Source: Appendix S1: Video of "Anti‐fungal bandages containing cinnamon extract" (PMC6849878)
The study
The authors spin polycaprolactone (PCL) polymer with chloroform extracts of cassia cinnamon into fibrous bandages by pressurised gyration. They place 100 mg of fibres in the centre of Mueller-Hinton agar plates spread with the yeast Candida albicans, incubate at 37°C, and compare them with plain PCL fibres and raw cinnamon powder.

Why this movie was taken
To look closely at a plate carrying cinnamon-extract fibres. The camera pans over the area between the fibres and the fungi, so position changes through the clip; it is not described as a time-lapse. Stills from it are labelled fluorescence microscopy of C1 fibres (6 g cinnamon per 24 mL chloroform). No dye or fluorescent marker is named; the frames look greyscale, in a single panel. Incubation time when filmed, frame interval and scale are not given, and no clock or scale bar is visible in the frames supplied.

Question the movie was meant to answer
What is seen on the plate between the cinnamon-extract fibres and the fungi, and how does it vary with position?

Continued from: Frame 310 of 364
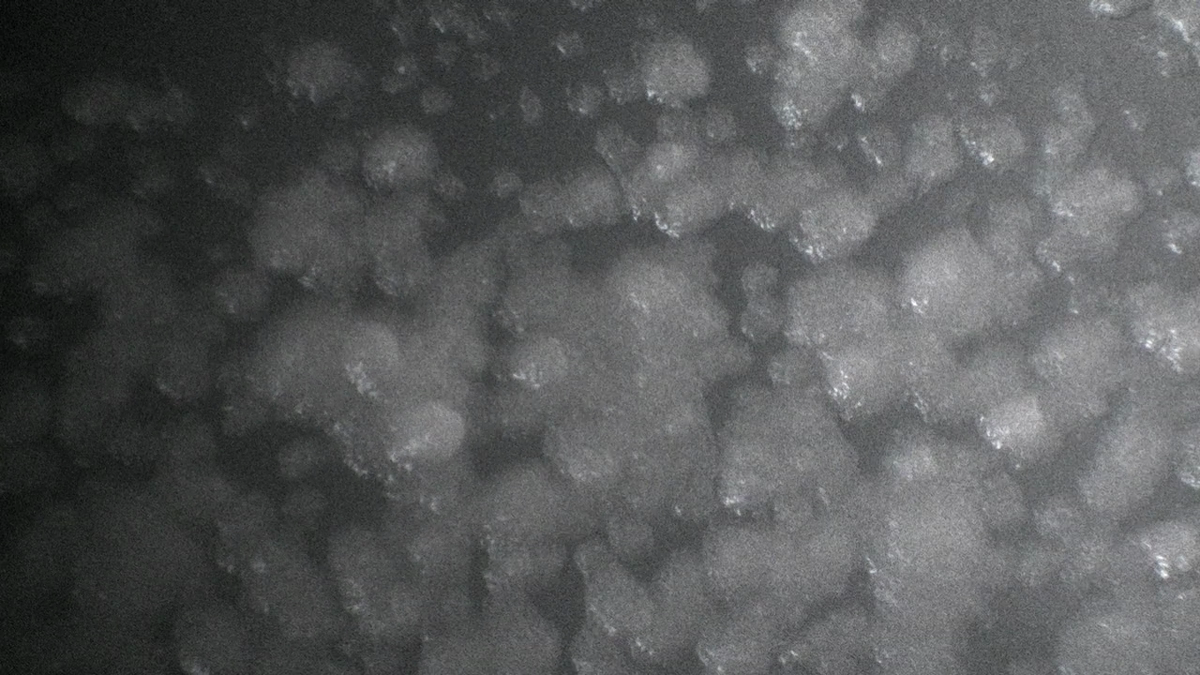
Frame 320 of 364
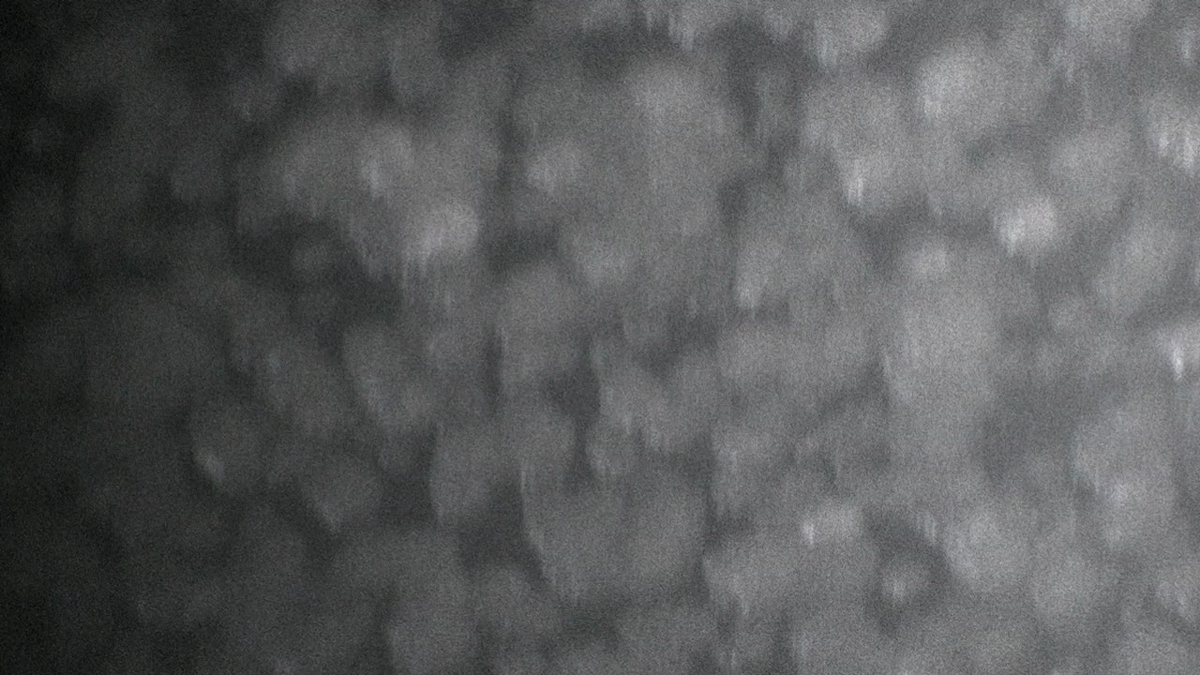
The presumed *Candida* growth does not visibly respond; after a brief hold the pan moves off again, carrying the small-lump margin out of view and revealing growth farther from the fibres. The lumps shift together and keep their arrangement, so none is spreading or merging.

The newly exposed growth is crowded, with only narrow gaps, but its lumps are not clearly larger than the big ones just behind the front. The change from sparse and small to packed therefore seems confined to a short margin. A sharp inhibitory threshold for cinnamon compounds could produce this, with yeast beyond it growing until neighbours limit one another; a patchy inoculum remains possible. Blur now hides tiny lumps, so their absence here is unproven.

Fine parallel "hairs" now hang from many lumps where glints sat before the pan resumed. *Candida* hyphae could not emerge that fast or all in one direction, so these are motion smear, not filamentation.

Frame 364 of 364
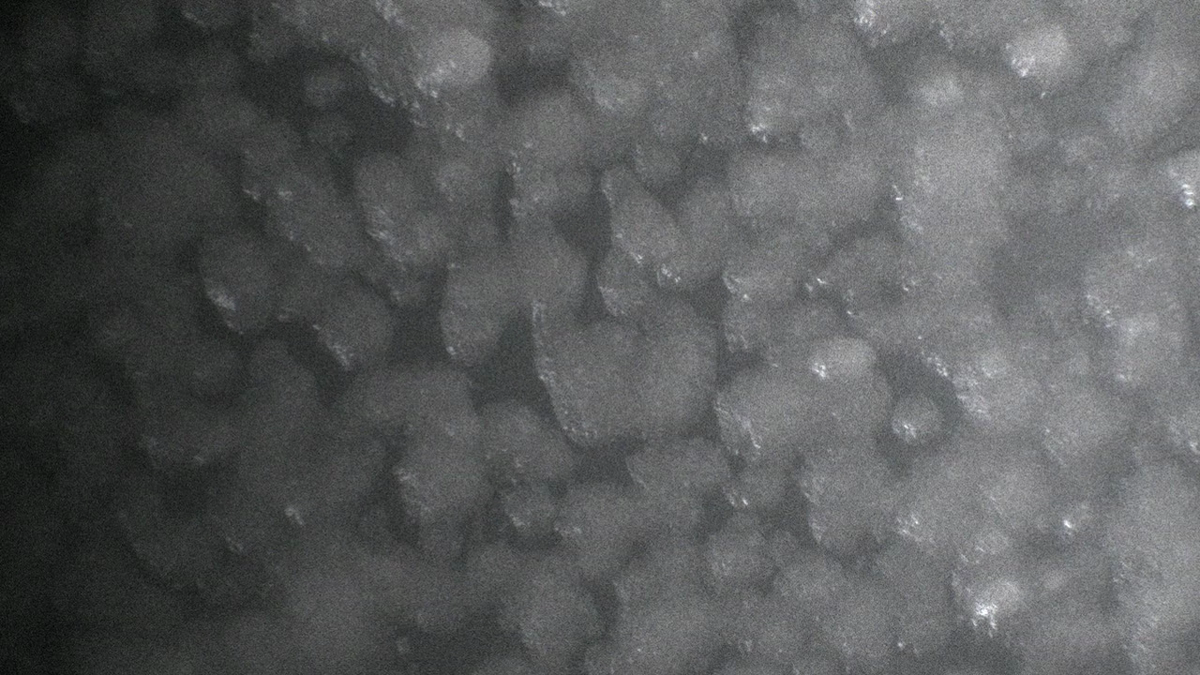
The presumed *Candida* growth is unchanged: the pan stops within about ten frames, and the lumps then hold still with no budding, spreading or merging. As the motion ends, the "hairs" shrink back to grainy glints on the same flanks, confirming smear over hyphae.

The sharper view tests what blur had hidden. A few small lumps sit in the gaps, but the many tiny, scattered ones of the margin are absent, so the sparse, small growth does seem confined to the edge nearest the fibres. Closely packed lumps, some lobed as if two colonies had joined, fit yeast growing until neighbours meet. Yet boundaries and bare gaps persist, so this is not a smooth confluent lawn; sparse seeding or weak residual inhibition could explain that, as could non-yeast aggregates.

Across the clip, mat, apparently empty agar, small-lump margin and crowded growth follow in order, as expected if cinnamon compounds diffuse outward and lose potency. Without a plain-PCL comparison or resolved cells, cause and identity remain inferences.

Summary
PCL fibres act mainly as a slow-degrading carrier; in other work, cinnamaldehyde, typically abundant in cassia extract, damages *Candida* membranes, lowers ergosterol (PMC3847835) and disrupts the mitotic spindle (PMC5807769). If it diffuses from the mat, yeast should fail to bud nearby and resume where the dose falls. The movie surveys this arrangement in space and captures no growth or killing. Frames 1–49 show the mat's edge, with looping, uneven strands that neither swell nor break up. A weak halo in the agar travels with the mat and fades outward; scattered fibre light, glare or autofluorescent cinnamon compounds could each cause it. The mat is gone by about frame 57, and agar without recognisable colonies follows through frame 141, with only a faint patch at the edge of view from about frame 131. A ragged front of presumed *Candida* growth enters from about frame 152. The pan stops around frame 180, and refocusing, complete by about frame 284, resolves grainy lumps: many small and scattered at the margin, large and merging behind it. The pan then moves outward between about frames 312 and 330 and ends on crowded growth with bare gaps. The lumps never visibly enlarge, bud or spread.

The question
The movie answers this partly. Moving outward, the plate carries fibres (frames 1–49), agar without recognisable colonies (frames 95 and 141), a margin with many small, sparse lumps (edge at 169–172, resolved at 264–310) and crowded, partly merged lumps (320–364). This order fits yeast suppressed by cinnamon compounds that weaken with distance. The sequence is clear; its cause and scale are not. The empty zone is at least a little over one field deep, roughly ten widths of an ordinary lump, but its full width cannot be measured without landmarks or a scale. Single cells there could be missed, and the lumps are not resolved into cells. With no plain-PCL plate in the movie, uneven inoculum or contact with the mat could also explain the edge.

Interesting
1. Many lumps nearest the fibres are smaller and sparser, though a few large ones lie among them. Usually, sparse colonies grow larger, so sublethal cinnamon may have slowed or delayed some; in azole disk tests a *Candida* subpopulation can grow slowly inside the inhibited zone (PMC13689009). Confidence is moderate to low, from one edge of one plate. Colony size against distance, with plain PCL as control, and replating clear-zone agar on drug-free medium would separate slowing, arrest and killing.

2. The growth forms grainy, separate mounds, with no recognisable hyphae. This could reflect stressed or aggregated yeast, sparse seeding, or non-yeast debris. The texture is clear; its meaning is uncertain. Calcofluor white and viability staining at higher magnification, beside untreated lawn, would show cell form and survival.

3. The strands vary greatly in thickness, with spindle-shaped swellings and probably a bead; later C1 fibres made the same way also varied widely, at 2.8 ± 3.7 μm (PMC8491196). Thick regions could hold more extract and release it more slowly, prolonging inhibition. The shapes are clear, but the release effect is a guess. Raman mapping of cinnamaldehyde and release assays on sorted thick and thin fibres would test it.

